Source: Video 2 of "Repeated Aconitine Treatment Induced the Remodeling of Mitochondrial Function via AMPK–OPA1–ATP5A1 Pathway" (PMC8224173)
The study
The authors culture ventricular heart muscle cells (NRVMs) from 1-day-old Wistar rats and treat them for 7 days, with the drug refreshed every 24 h, with aconitine (a plant alkaloid, 0 to 80 µM) or dopamine (50 µM, positive control drug). They examine cell health, contraction, mitochondria and energy metabolism.

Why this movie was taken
It is one of two videos cited where beating of the living cultures is described for 5 µM aconitine and dopamine. The file has no descriptive caption or label, so it is not certain whether this one shows untreated, aconitine-treated or dopamine-treated cells. It is one field of transmitted-light microscopy with black bars at the sides. No fluorescent marker is mentioned for it; the red and cyan horizontal lines over the left part are not explained and look like a recording or display artefact. Frame interval, playback speed and scale are not given; many frames are repeats (about 366 distinct of 1917).

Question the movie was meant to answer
Do the cells in this culture contract, and if so how often, how strongly and how regularly?

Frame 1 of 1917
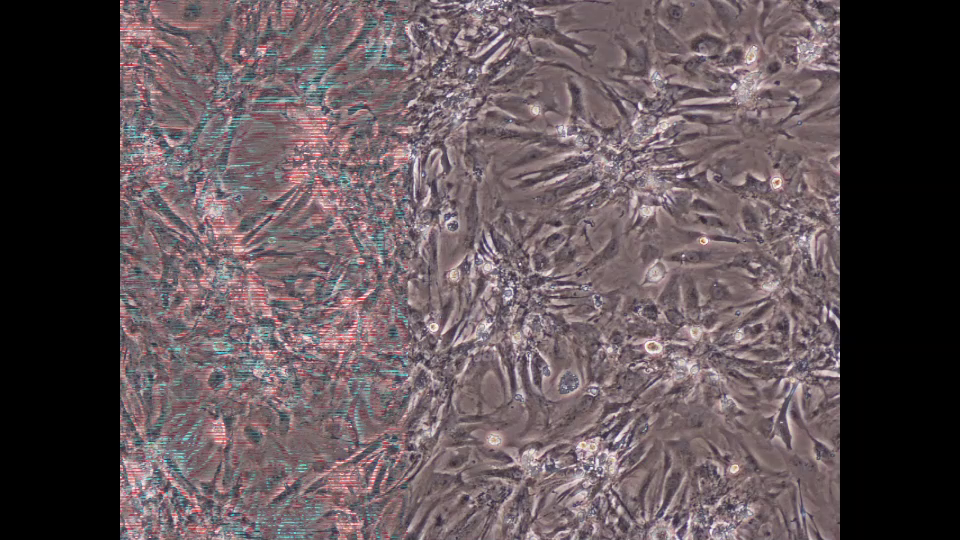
Neonatal rat ventricular myocytes have attached and joined into a network, with spindle-shaped cells radiating from dense, raised clusters that they share as anchoring hubs. The broad, thin cells between the hubs are probably cardiac fibroblasts or well-spread myocytes, which phase contrast alone cannot separate. In such cultures, spontaneously depolarising cells trigger their neighbours through gap junctions. Sodium channels carry the upstroke, L-type channels admit calcium, ryanodine receptors release more from the sarcoplasmic reticulum, and the myofibrils shorten; SERCA and sodium-calcium exchange then clear the calcium so the cells relax, at a steady cost in mitochondrial ATP.

The experiment asks whether a week of drug alters that cycle. Aconitine keeps sodium channels from inactivating, which can load cells with sodium and then calcium and disturb rhythm; dopamine can speed and strengthen beating through β-adrenergic signalling. This dish's treatment is unknown.

The cells are mostly well attached and elongated, so the network looks structurally capable of pulling together. Scattered rounded, phase-bright cells are probably dying or detached, and a few granular, vacuole-filled cells suggest stress, though both also occur in untreated week-old cultures. One still cannot show beating; shortening toward the hubs, and whether they move together, will be the test.

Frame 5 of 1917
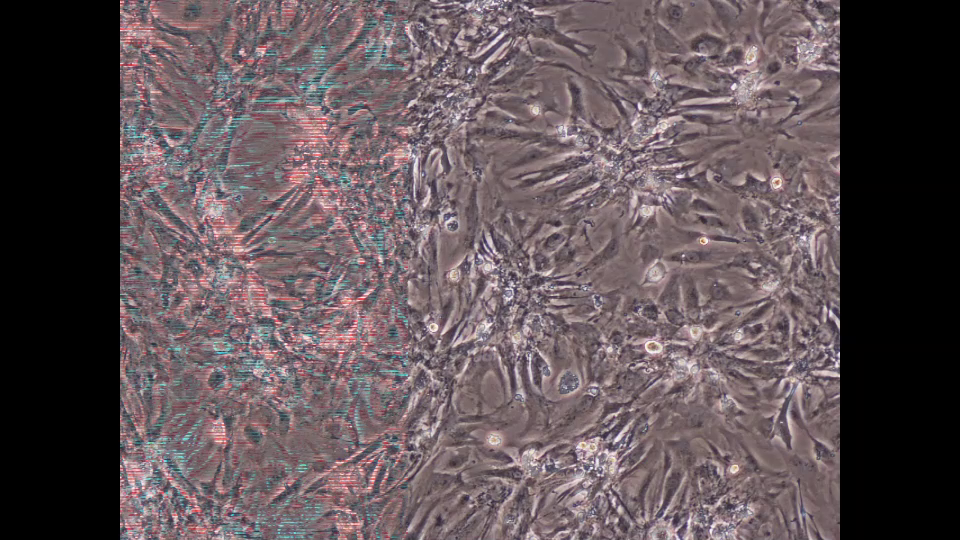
The myocyte network is contracting: between frames 1 and 5 the dense hubs tighten, and the spindle-shaped cells around them are drawn a little further inward while the broad, thin cells between hubs give way and stretch. Hubs in the striped and the clear parts of the field tighten together, so this is a coordinated beat rather than a local twitch. An action potential has probably spread through gap junctions, letting calcium release and myofibril shortening occur across the whole layer within a few frames.

The movement is small, roughly one percent of a spindle cell's length over this interval, because these cells grip a rigid dish and much of their force goes into tension instead of shortening. One contraction says nothing yet about rate or rhythm, nor about which treatment the dish received.

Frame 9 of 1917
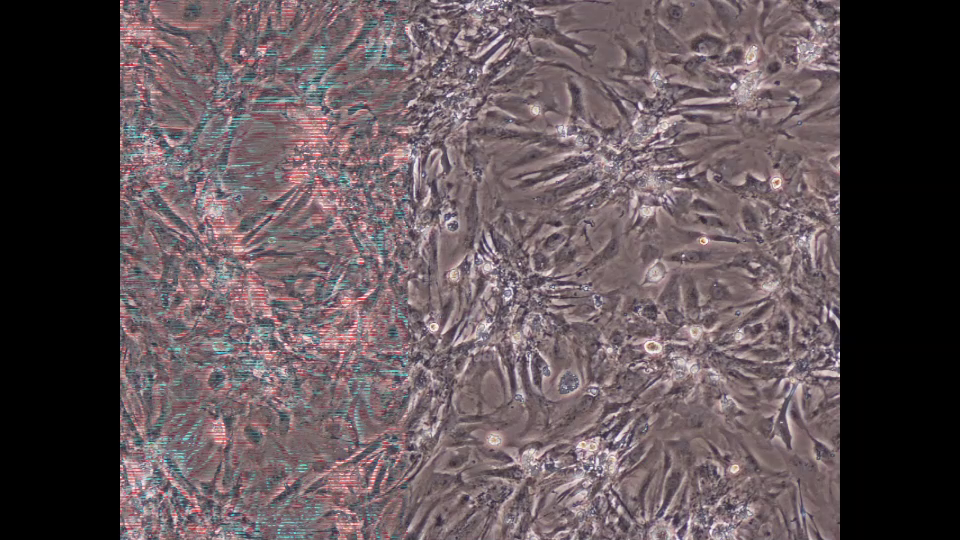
The myocyte network relaxes: by frame 9 the hubs have loosened again, the spindle-shaped cells have slid back outward, and the stretched thin cells between hubs have recoiled, giving back most of the shortening seen at frame 5. The return happens on both sides of the striped region's edge, so the layer relaxes as a unit.

Such a quick recovery is what a normal twitch requires. Calcium is probably being pumped back into the sarcoplasmic reticulum by SERCA and out of the cell by sodium-calcium exchange, the cross-bridges let go, and the elastic cells and their attachments pull everything back to resting length. Rounded cells lying on the strands ride along slightly, while those on the thin cells barely move. One full contraction and relaxation shows that the cells are excitable and coupled, but rate, regularity and treatment need more beats.

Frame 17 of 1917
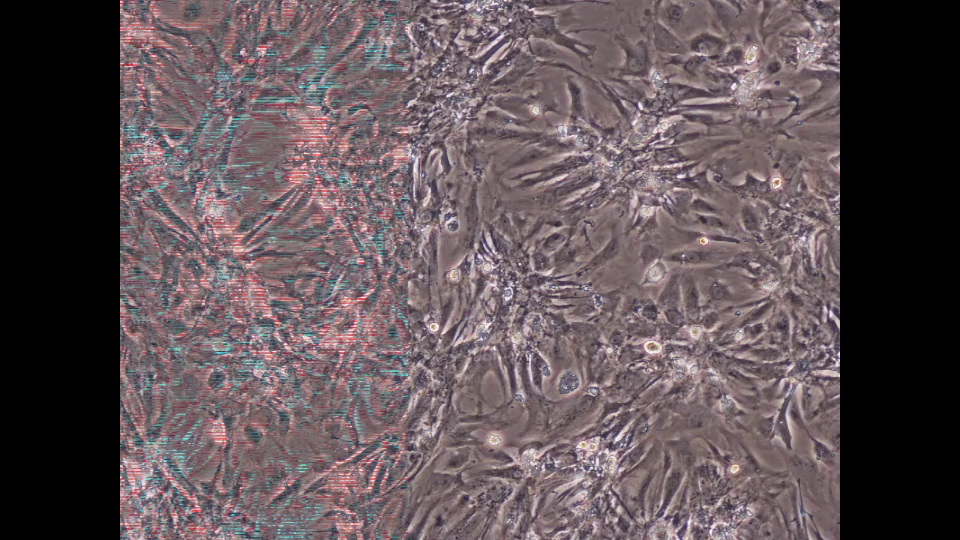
The myocyte network is in its resting phase: between frames 9 and 17 the hubs loosen only slightly further and the spindle-shaped cells settle at their full resting length on both sides of the striped region's edge. The small movement continues the relaxation already under way, with no new contraction at the moments compared.

This is diastole between beats. With the myofibrils relaxed, SERCA has probably reloaded the sarcoplasmic reticulum while the pacemaking cells drift toward threshold, although phase contrast shows neither calcium nor voltage. The pause proves that the layer can release its tension fully rather than remaining partly contracted, which argues against a sustained contracture. It cannot be assigned to a drug effect.

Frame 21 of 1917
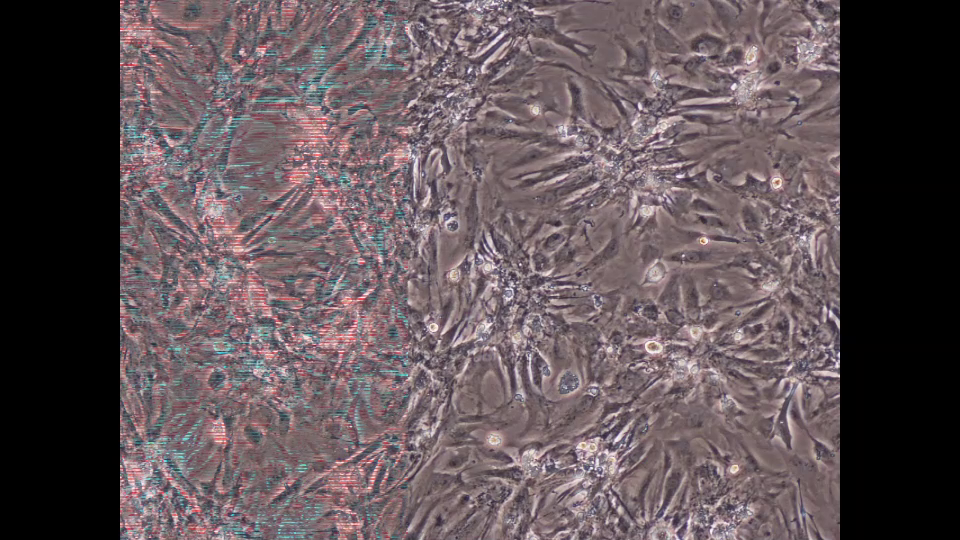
The myocyte network beats a second time: between frames 17 and 21 it passes from full rest to full contraction, with the hubs tightening together across the whole field. The strongest pull is at hub margins, where spindle-shaped cells move inward by roughly two percent of their length while the thin cells between hubs stretch. This contraction follows the previous one by about 16 frames and reaches a similar depth, so the pacemaking cells are firing repeatedly.

The parallel spindle-shaped cells spanning the gap between two hubs are a poor place to look for it. Their middle stays still and their ends are, if anything, pulled slightly apart toward the hubs they join, so they are probably stretched by stronger neighbours while holding their own tension. Two beats suggest a regular rhythm but cannot establish it, and treatment remains unknown.

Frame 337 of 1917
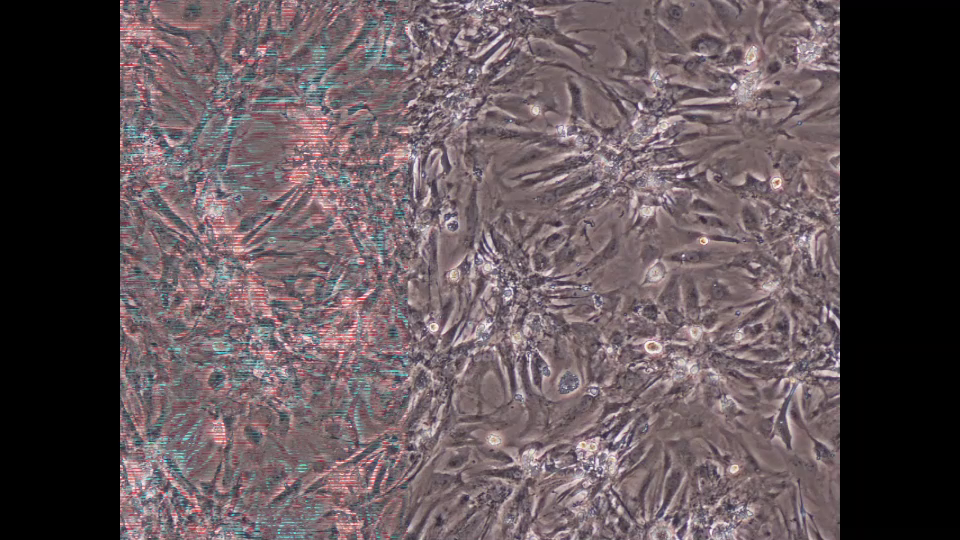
The myocyte network beats steadily through this stretch: the hubs tighten and release 16 times after the contraction at frame 21, about once every 19 frames, and frame 337 catches them part-way into the next shortening. The depth of contraction hardly varies and no beat drops out, so a dominant pacemaker is probably driving the layer and gap junctions are carrying each action potential through it. Hubs on both sides of the striped region's edge move together, which shows that the beat is a property of the cells and not of the stripes.

Between beats the spindle-shaped cells return to the same length, and the rounded and vacuole-filled cells stay attached. No sustained contracture or spreading detachment appears, so calcium is probably being cleared after each beat. Beat-to-beat variation smaller than about five frames cannot be judged, because many frames repeat, and neither drug can be inferred.

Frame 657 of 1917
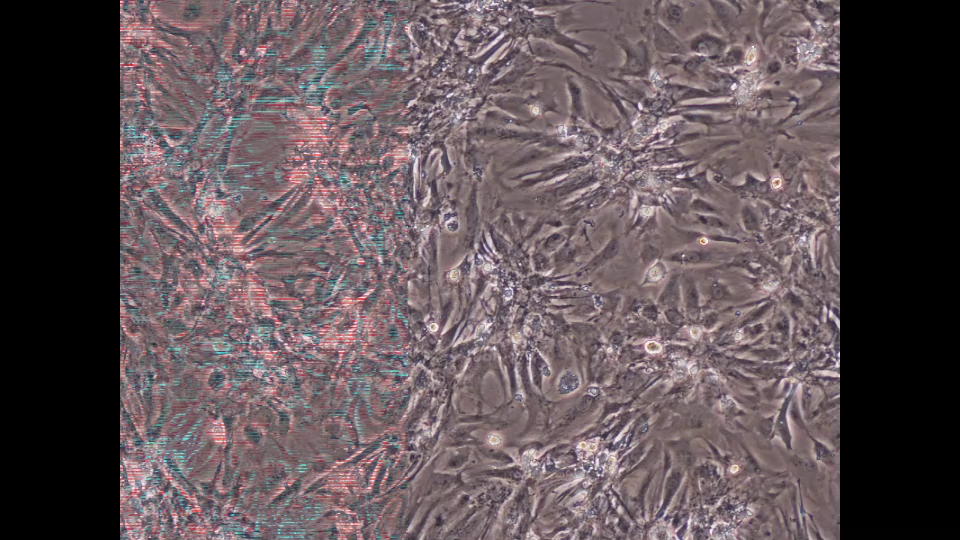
The myocyte network keeps the same rhythm: about 17 more coordinated beats occur, again one every 19 frames or so, with no pause, and frame 657 falls during the shortening of the next one. Hubs in the striped and clear areas contract together within the time resolution, as expected if gap junctions carry the action potential across the layer in a fraction of a second. A slower path through fibroblasts or poorly coupled cells would show as a lag or a dropped beat, and neither is resolved.

The contractions are as deep as before and the cells regain the same length after each. The myofibrils, calcium stores and ion pumps are therefore keeping pace with the demand over this stretch, although neither calcium nor ATP is measured. The hubs stay anchored and no new cell loss is visible.

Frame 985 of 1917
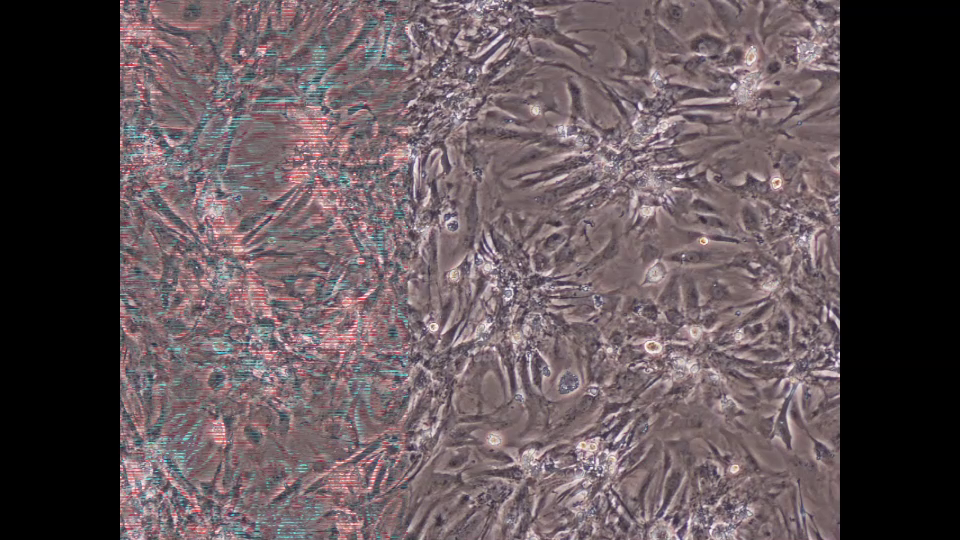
The myocyte network goes on beating without interruption: another 18 or so coordinated contractions pass at the same spacing and depth, and at frame 985 the hubs are letting go after the latest one. The shortening recurs at hubs throughout the field while the thin cells around them are stretched and recoil, a pattern that only active pulling by the cells would produce.

Repeated full recovery means that calcium rises and falls with each beat and does not stay high enough to lock the myofibrils. The cells must also still have usable ATP, since both cross-bridge cycling and calcium pumping need it, but how close the supply is to failing is not visible. The dense strands stay anchored and the rounded and vacuole-filled cells do not visibly increase. The beat is established, but its rate in real time and the treatment remain unknown.

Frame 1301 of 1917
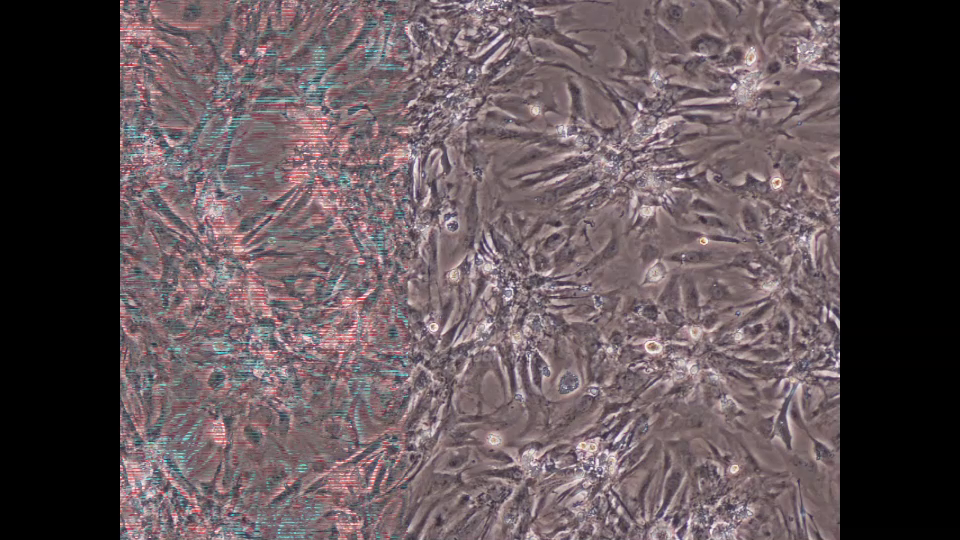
The myocyte network holds its rhythm: about 16 further beats follow at close to 19-frame spacing, and frame 1301 catches the hubs more than half-way into the next shortening. Contraction depth is steady, with no missed, doubled or fused beats resolved, so the pacemaking cells are reaching threshold reliably and the layer is following each time.

The parallel cells joining two hubs still appear almost fixed in length. The hubs at either end shorten and pull on them about equally, so these cells can carry the force without moving much. Local stillness in this culture therefore does not mean local silence. The steady pattern gives no sign of the early or chaotic beats that sodium and calcium overload can provoke, but variation below the sampling limit would be missed, and treatment stays unassigned.

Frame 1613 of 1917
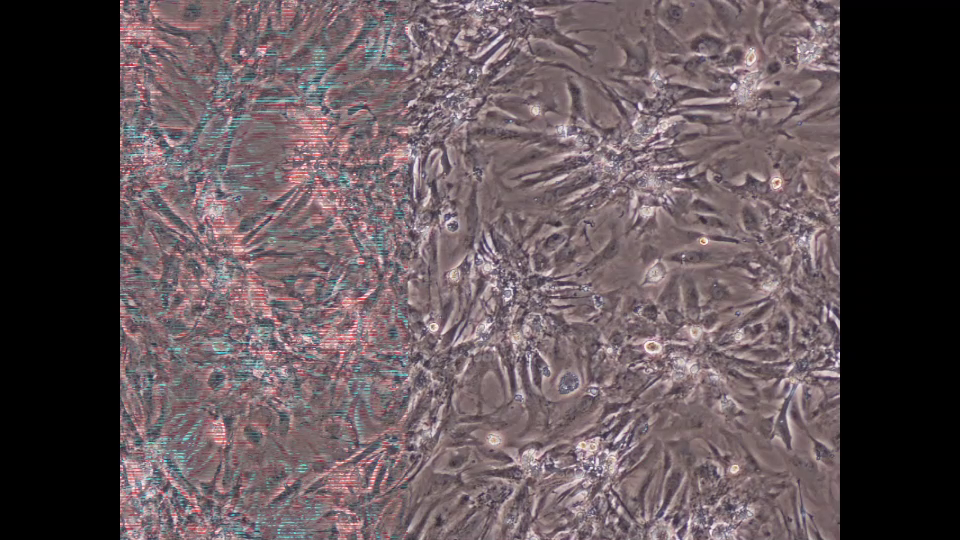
The myocyte network did not change its behaviour: about 17 more beats pass at the same spacing and depth, hubs across the field contract together, and frame 1613 falls during relaxation. Each time the spindle-shaped cells return to their resting length, while the hubs stay anchored and the rounded and vacuole-filled cells remain in place.

An unbroken run of this length shows that excitation, calcium release and calcium removal remain coupled in this dish. It argues against contracture and failed excitation during the recording. It does not show that the cells are unharmed, because a culture can beat regularly with depleted reserves or slowly changing mitochondria, and it points to neither treatment.

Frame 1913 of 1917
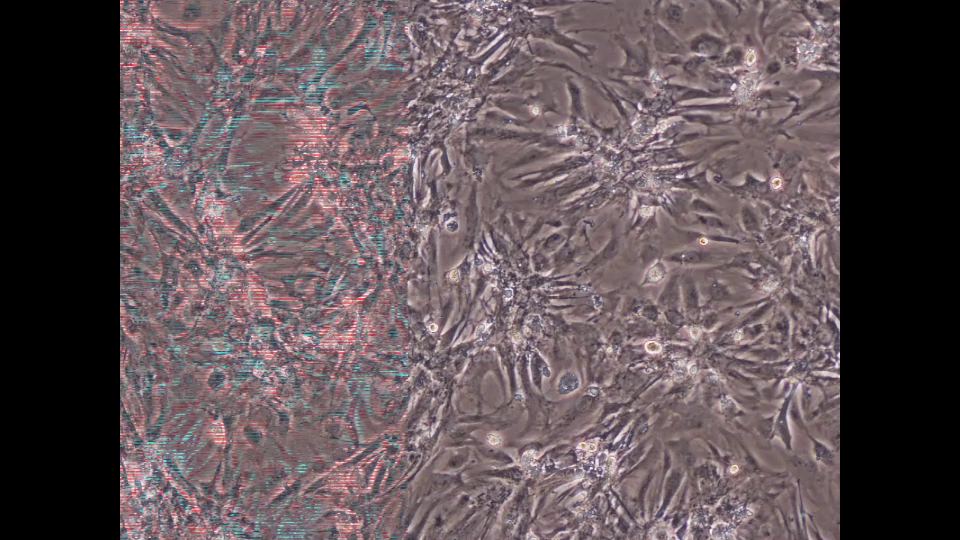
The myocyte network is still beating at the end of the film: about 16 more contractions occur, and frame 1913 shows the hubs at the height of the last one. The beat is as deep as at the start and its spacing is little changed, so there is no resolvable tiring, rate change or loss of coordination over the recording.

The culture has therefore contracted about once every 19 frames throughout, some 102 times in all, with hubs on both sides of the striped region's edge moving together. Shortening is shallow, as is common for cells gripping a rigid dish, and force is not measured. The network shows no contracture or spreading detachment. Without the playback speed the rate cannot be fixed in beats per minute, and neither aconitine nor dopamine treatment can be inferred from a regular beat alone.

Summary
Neonatal rat ventricular myocytes form a network of spindle-shaped cells radiating from dense hubs, with thin cells between them that may be fibroblasts. In such cultures, action potentials spread through gap junctions, calcium entry triggers sarcoplasmic reticulum release, and myofibrils shorten; calcium removal then lets them relax.

The culture beats throughout. At each contraction the hubs tighten and draw the neighbouring spindle-shaped cells inward, while the thin cells between hubs stretch and then recoil. The first beats are near their height at frames 5 and 21, with rest between them at frame 17, and frame 1913 catches one of the last. About 102 beats occur over the file, one every 19 frames or so. Hubs in the striped and clear parts of the field move together, so the recurring movement belongs to the cells and not to the stripes.

Movement is shallow: the most mobile hub margins shift by roughly two percent of a spindle cell's length. The cells regain the same resting length after each beat, and no contracture or spreading detachment is visible.

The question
Yes, the cells contract. The beats are coordinated across the field, similar in depth from start to end, and regular within the limits of the recording, with no pause or dropped beat. Only about 366 distinct pictures exist, between three and four per beat, so timing variation under about five frames, the speed of contraction and any delay between hubs cannot be resolved.

The rate depends on playback speed. If the file ran in real time at 30 frames per second it would be about 95 beats per minute, and at 60 about 190; untreated neonatal rat myocytes in another study beat at about 129 per minute (PMC3440323). The study's other movie, a different culture, beats about once every 30 frames, so this one is some 1.6 times faster if both play at the same speed. That file is not labelled either, so the difference cannot be assigned to aconitine or dopamine. Force is not measured.

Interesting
First, shortening concentrates at the hubs, while thin cells between them are stretched and the parallel cells bridging two hubs hardly change length. The movement is clear; the idea that hubs concentrate myocytes and that fibroblasts act as passive springs is a guess. Staining for troponin and vimentin with traction-force imaging would test it.

Second, hubs separated by broad, thin cells beat together. Either myocyte strands link them or the thin cells conduct, and the frames cannot say which. Connexin 43 staining and fast voltage mapping, which could resolve the delay between hubs, would separate these.

Third, vacuole-filled and rounded, phase-bright cells persist beside beating neighbours. Vacuoles could reflect lipid storage, autophagy or swelling, and rounded cells may be dying. Their presence is clear, but their cause is unknown and need not be drug treatment. Lipid, lysosome, mitochondrial-potential and viability dyes in matched untreated and treated dishes would help.

